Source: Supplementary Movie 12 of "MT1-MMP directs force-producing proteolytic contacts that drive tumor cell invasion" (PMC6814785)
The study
The authors plate human MDA-MB-231 breast cancer cells on a thin layer of fibrillar type I collagen and film invadopodia, the actin-based, matrix-degrading contacts that invasive cells form with the matrix. They test how these contacts and the collagen fibres behave under drugs, laser cutting or altered matrix.

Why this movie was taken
It is the altered-matrix condition. The polymerised collagen was chemically cross-linked (4% paraformaldehyde, 20 min) and washed before cells were added, to make the fibres more resistant to deformation; no drug is mentioned. Green is Tks5-GFP, an invadopodia scaffold protein stably expressed by the cells; magenta is fluorescently labelled collagen. Single panel, spinning-disk confocal; the live-imaging method gives z-stacks of 11 planes 0.5 µm apart, one per min. The printed clock (h:min) runs from 00:00 to 01:00. Scale bar 10 µm. The white asterisk at lower right is not explained in the text available; in similar movies of this paper it marks an unlabelled or low-expressing cell.

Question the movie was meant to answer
How do the Tks5-GFP structures and the collagen under the cell behave over an hour when the collagen is cross-linked?

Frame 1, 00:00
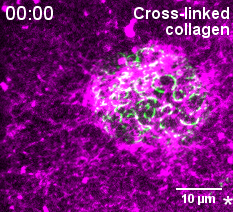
This MDA-MB-231 cell is gripping and remodelling the collagen beneath it through invadopodia, which Tks5 marks. From other work, Tks5 scaffolds the machinery that drives Arp2/3 actin assembly at these contacts, while the membrane protease MT1-MMP cleaves collagen there. On fibrillar collagen, invadopodia form along fibres and can bow into arcs and rings that push fibres outward as proteolysis loosens them. Cross-linking should make fibres harder to bend and perhaps harder to cleave, so this movie probes whether the structures can still grow and displace matrix.

At the start of filming the cell already has a mature array: across a footprint of roughly 20–25 µm, Tks5 forms dozens of short segments, arcs and near-complete rings, the larger ones about 4–5 µm across. Many arcs coincide with collagen, as expected if they assemble along fibres, and several rings enclose collagen-poor interiors. Those gaps fit matrix being cleared or pushed aside before imaging, although pre-existing pores or fibres displaced out of focus could look similar. Collagen is also denser under and around the cell than farther away, probably because the cell has pulled fibres inward. Cross-linking therefore has not prevented curved invadopodia from forming; whether they expand is still open.

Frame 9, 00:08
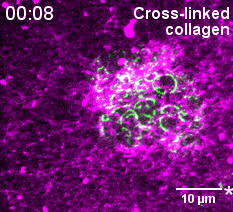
The cell is rebuilding its invadopodia within minutes, but different contacts follow different courses. The largest ring, beside the central ring and slightly away from the asterisk, stays about 5 µm across around the same collagen-poor gap, and its Tks5 outline becomes a little more continuous. The big central ring also holds its place while the Tks5 segments inside it rearrange. Nearby, a small arc broadens from roughly 2.5 to 4 µm, so cross-linked collagen does not block all growth. New arcs strengthen on the opposite side of the central ring from about 00:03. Meanwhile a bright arc near the asterisk-side margin breaks up by 00:04–00:05, and a small ring beside the largest one is gone by 00:08.

One reading is that stiff fibres resist the push of actin assembly, leaving some rings stalled until they dissolve. Without an uncross-linked cell in this film, this is a guess. Where the asterisk-side arc is lost, collagen keeps its brightness relative to distant matrix, so the contact dissolves without obvious local loss or release of fibres. Distant collagen aggregates stay put.

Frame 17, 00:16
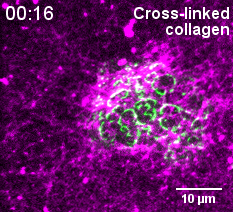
The cell is moving its Tks5 scaffold to new contacts while the oldest rings keep their shape. The 5-µm ring neither widens nor collapses. Its outline thins and breaks while Tks5 concentrates in one thick segment facing the cell centre, so the collagen gap outlasts the full ring, as expected if the matrix there was already cleared or displaced. The central ring's rim and inner arcs intensify.

Growth continues elsewhere. A short arc lengthens from 00:09 into an elongated, collagen-lined contour about 5 µm long. In a neighbouring collagen-poor pocket, a small ring appears, widens by 00:11, breaks up, and another appears by 00:15. Stalling is therefore not universal; local fibre arrangement may decide which contacts can grow.

By 00:16, Tks5 patches and the dense collagen fringe have faded at the margin farthest from the asterisk, which has drawn in by 2–3 µm, while the asterisk-facing and lower edges have advanced by 1–2 µm and gained arcs. The cell is shifting its footprint toward the asterisk. Central contacts stay sharp, so focus is unlikely to explain the whole change.

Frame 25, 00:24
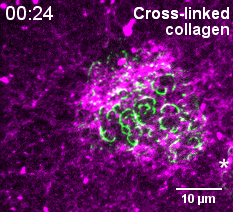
The cell re-extends over matrix it had just left while recycling small contacts. From about 00:19, Tks5 arcs assemble along the margin farthest from the asterisk, and by 00:24 thin curved segments lie about 2 µm beyond the edge of 00:16, roughly where the cell stood at 00:08. The withdrawal from that side was therefore brief rather than the start of steady movement, and the asterisk-facing edge has not yet given ground. The footprint has grown to about 27 µm across.

At the asterisk-facing edge, a faint arc closes into a clean ring nearly 3 µm wide by 00:20–00:21, then opens and fragments by 00:24. A larger loop beside it also closes and breaks, and the elongated, collagen-lined contour falls apart. Contacts on stiff fibres can therefore complete a ring yet dissolve without expanding much, perhaps because Arp2/3-driven pushing cannot displace the collagen. The 5-µm ring keeps its width and thick inner segment. The central ring loses Tks5 from its lower asterisk-facing rim from about 00:22, again without collapse.

The weakly labelled neighbour, whose Tks5 specks were at the edge of view from the start and had nearly left it after 00:12, moves back in beside the asterisk from about 00:20, consistent with a low-expressing cell.

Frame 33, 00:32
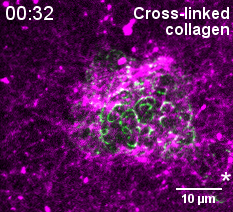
The cell is withdrawing from the asterisk-facing side while placing new contacts on the far side, so the shift toward the asterisk at 00:16 has reversed. The small Tks5 rings and arcs along the asterisk-facing edge fragment by about 00:28, and by 00:31 Tks5 lines a new margin roughly 2–3 µm further in, although a lobe nearest the asterisk remains within a few micrometres of the neighbour's Tks5. A collagen strand now runs from a nearby aggregate toward that edge; perhaps the cell is pulling on it. On the far side, arcs briefly outline a new lobe, and thin Tks5 structures spread about 2 µm along the adjacent flank.

The 5-µm ring loses its rim after 00:27, leaving only a short inner bar by 00:32, yet its collagen gap remains. This supports disassembly without further expansion or matrix recoil. The paired loops beside the central ring break down too. The central ring loses most Tks5 from its asterisk-facing side by 00:28 but keeps the rest of its outline, and a nearby arc closes into an oval about 4 µm long. General Tks5 dimming at 00:32 may be partly focus.

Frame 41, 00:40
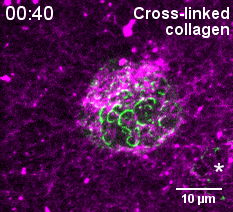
The cell is now contracting its footprint from several sides and drawing some collagen in with it. The lobe beyond the far margin empties and the asterisk-facing lobe is withdrawn mainly between 00:33 and 00:37, so the spreading I described at 00:24–00:32 was transient. The adherent area rounds from about 27 to 22 µm across, while central Tks5 stays sharp, so focus alone is an unlikely cause. At the asterisk-facing flank, dense collagen moves inward by roughly 1 µm and sharpens into a rim, and the nearest aggregate shifts about 0.4 µm toward the cell, whereas distant aggregates stay still. Matrix under the opposite flank does not measurably move as that edge retreats. Actomyosin traction on still-attached fibres probably does this, meaning cross-linked collagen remains locally movable.

Inside, the cell keeps remodelling contacts. The central ring holds its diameter, with only scattered Tks5 on its asterisk-facing side, as its inner arc breaks into puncta after 00:37. Next to it, Tks5 thickens into a strong half-ring by 00:36, and a ring about 2.5 µm wide closes below it by 00:40. The old 5-µm ring's collagen gap looks narrower and less empty, weakening my claim that the matrix did not recoil.

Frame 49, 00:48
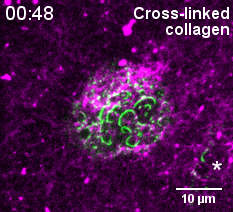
The cell is shifting its footprint sideways, withdrawing from the asterisk-facing flank while spreading on the opposite lower flank. The asterisk-facing margin and its collagen rim move inward by 1–2 µm and the arcs there weaken. From about 00:43, Tks5 outlines a collagen-poor pocket and then a small ring near or beyond the opposite edge. The contraction in my last note has therefore become asymmetric. The collagen aggregate just outside the retreating edge springs outward by about 0.4 µm by 00:46, then slips about half-way back by 00:48, perhaps as traction on it is released and reapplied.

Contacts in the middle remodel largely in place. Separate Tks5 segments on the advancing side join by 00:47–00:48 into a curved contour 7–8 µm long, probably by scaffold recruitment between them. The central ring stays open on its asterisk-facing side, as it has since about 00:28; a short arc persists at its base while its upper arc and a short inner arc strengthen. The 2.5-µm ring below opens into a hook by 00:44. Neither clearly widens, consistent with local resistance to expansion. The neighbour near the asterisk also strengthens a short Tks5 arc.

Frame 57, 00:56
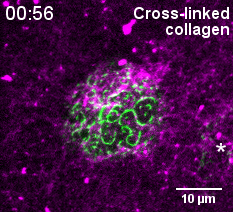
The cell keeps shifting its footprint away from the asterisk while rebuilding invadopodia behind the new edge. Its asterisk-side flank withdraws about 1.5 µm more, leaving a weaker collagen rim, which fits traction being released there. On the opposite flank, Tks5 arcs and small loops multiply, mostly after 00:53, and that edge advances by roughly 1 µm.

In the middle, the central ring rebuilds part of its lower rim. Its base joins the neighbouring half-ring's limb, and a short arc reappears on the lower asterisk-facing side by 00:55–00:56, within about 0.3 µm of where Tks5 was lost at 00:22–00:24. A gap of about 3 µm remains on the asterisk-facing side, and the contour is still about 5 by 6 µm. A ring can therefore recruit scaffold again along an old boundary as well as dissolve, perhaps because matrix fibres still template it. Nearby, the long contour's lower hook extends into a U, and the 2.5-µm hook gains a longer arm by 00:55. These contacts probably grow by adding scaffold along their length, with little outward displacement of collagen.

The neighbour dismantles its bright arc by 00:51–00:52, showing only faint, transient structures afterward.

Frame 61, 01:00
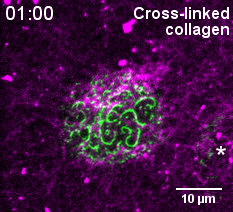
The cell ends the hour still turning over its invadopodia, with little expansion of the large ones. The central ring keeps the base it regained, joined to the neighbouring half-ring, but the short arc on its lower asterisk-facing side weakens and fragments by 01:00, while its upper arc curls inward as a hook. The repair was therefore only partly lasting, and the ring's width barely changes. Below it, the long arm of the 2.5-µm hook becomes more continuous. Inside the U-shaped contour, Tks5 puncta gather by 00:59 into a ring about 1 µm wide, probably a new contact assembling on residual matrix.

The cell also pulls back by about 2 µm after 00:58 from a nearly stationary collagen aggregate at its upper edge, while Tks5 arcs strengthen along the lower advancing flank.

Over the hour, cross-linked collagen permitted assembly, closure and turnover, but the larger contours mostly held their size. In this study's uncross-linked film, by contrast, a ring widened from about 5 to 11 µm in 35 min. That fits stiff fibres resisting actin-driven pushing. Reduced cleavage could contribute, because 4% paraformaldehyde nearly abolished MMP1 digestion of sclera [PMC7734860].

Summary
MDA-MB-231 cells assemble invadopodia along collagen fibres. From other work, Tks5 scaffolds the Arp2/3 actin assembly that pushes fibres while MT1-MMP cleaves them. Here the cell began with a mature array of Tks5 arcs and rings on cross-linked collagen (00:00). By 00:16 it had built several curved contours beside the central ring, around collagen-poor pockets. Small contacts then formed, closed and broke up within minutes, while larger contours mostly kept their outlines. The 5-µm ring lost its rim after 00:27 without widening further. The central ring stayed about 5 by 6 µm; its asterisk-facing side opened at 00:22–00:28 and did not close again, although part of the lower rim was rebuilt by 00:56. The footprint first shifted toward the asterisk (to 00:16), spread to about 27 µm (00:20–00:32), then contracted to about 22 µm (00:32–00:40), drawing nearby collagen inward. The cell then withdrew from the asterisk-facing flank and advanced on the opposite one, finishing about a fifth smaller in area. Actomyosin traction probably drove the contraction.

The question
The movie answers it largely, with help from its companion films. On cross-linked collagen the cell still assembles, closes and dismantles invadopodia, and some arcs lengthen, mostly before 00:16 and again at 00:40–00:56. Large rings rarely expand: the central ring keeps nearly the same boundary all hour, and collagen around it is not pushed outward, although fibres at the asterisk-facing margin move about 1 µm with contraction. In the study's uncross-linked film, rings instead widen, one from about 5 to 11 µm in 35 min, and fibres are pushed aside. This fits cross-linked fibres resisting displacement. It does not isolate stiffness: in the film with the MMP inhibitor GM6001, rings also fail to expand much, and 4% paraformaldehyde nearly abolishes MMP1 digestion of sclera [PMC7734860]. Each film shows mainly one cell. Collagen dims by about half both under the cell and far from it, probably from bleaching, so dimming alone does not show degradation.

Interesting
First, the cell moves past its own contacts. The footprint's centre shifts about 9 µm over the hour, so the central ring goes from mid-footprint to near the retreating edge, yet its remaining walls stay in place while distant aggregates are nearly still. Invadopodia may be anchored to matrix while the cell body translocates. I am confident of the observation; membrane and integrin labels would test the anchoring.

Second, Tks5 returns along part of a lost rim. The lower asterisk-facing rim empties by 00:24 and refills by 00:56 within about 0.3 µm of its old position. Residual fibres, or membrane components left in place, may template reassembly. I am moderately sure of the reuse but unsure of the cause. Laser-cutting either the rim or its fibre and tracking Tks5 recovery would separate these.

Third, the cell withdraws from the flank facing a weakly labelled neighbour. The neighbour's Tks5 is at the edge of view from the start, re-enters from about 00:20 and comes within a few micrometres of the cell's lobe by 00:30–00:32, just before that lobe retracts. Contact repulsion is possible, but no membrane contact is visible and my confidence is low. Membrane labelling of both cells, compared with isolated cells, would test it.

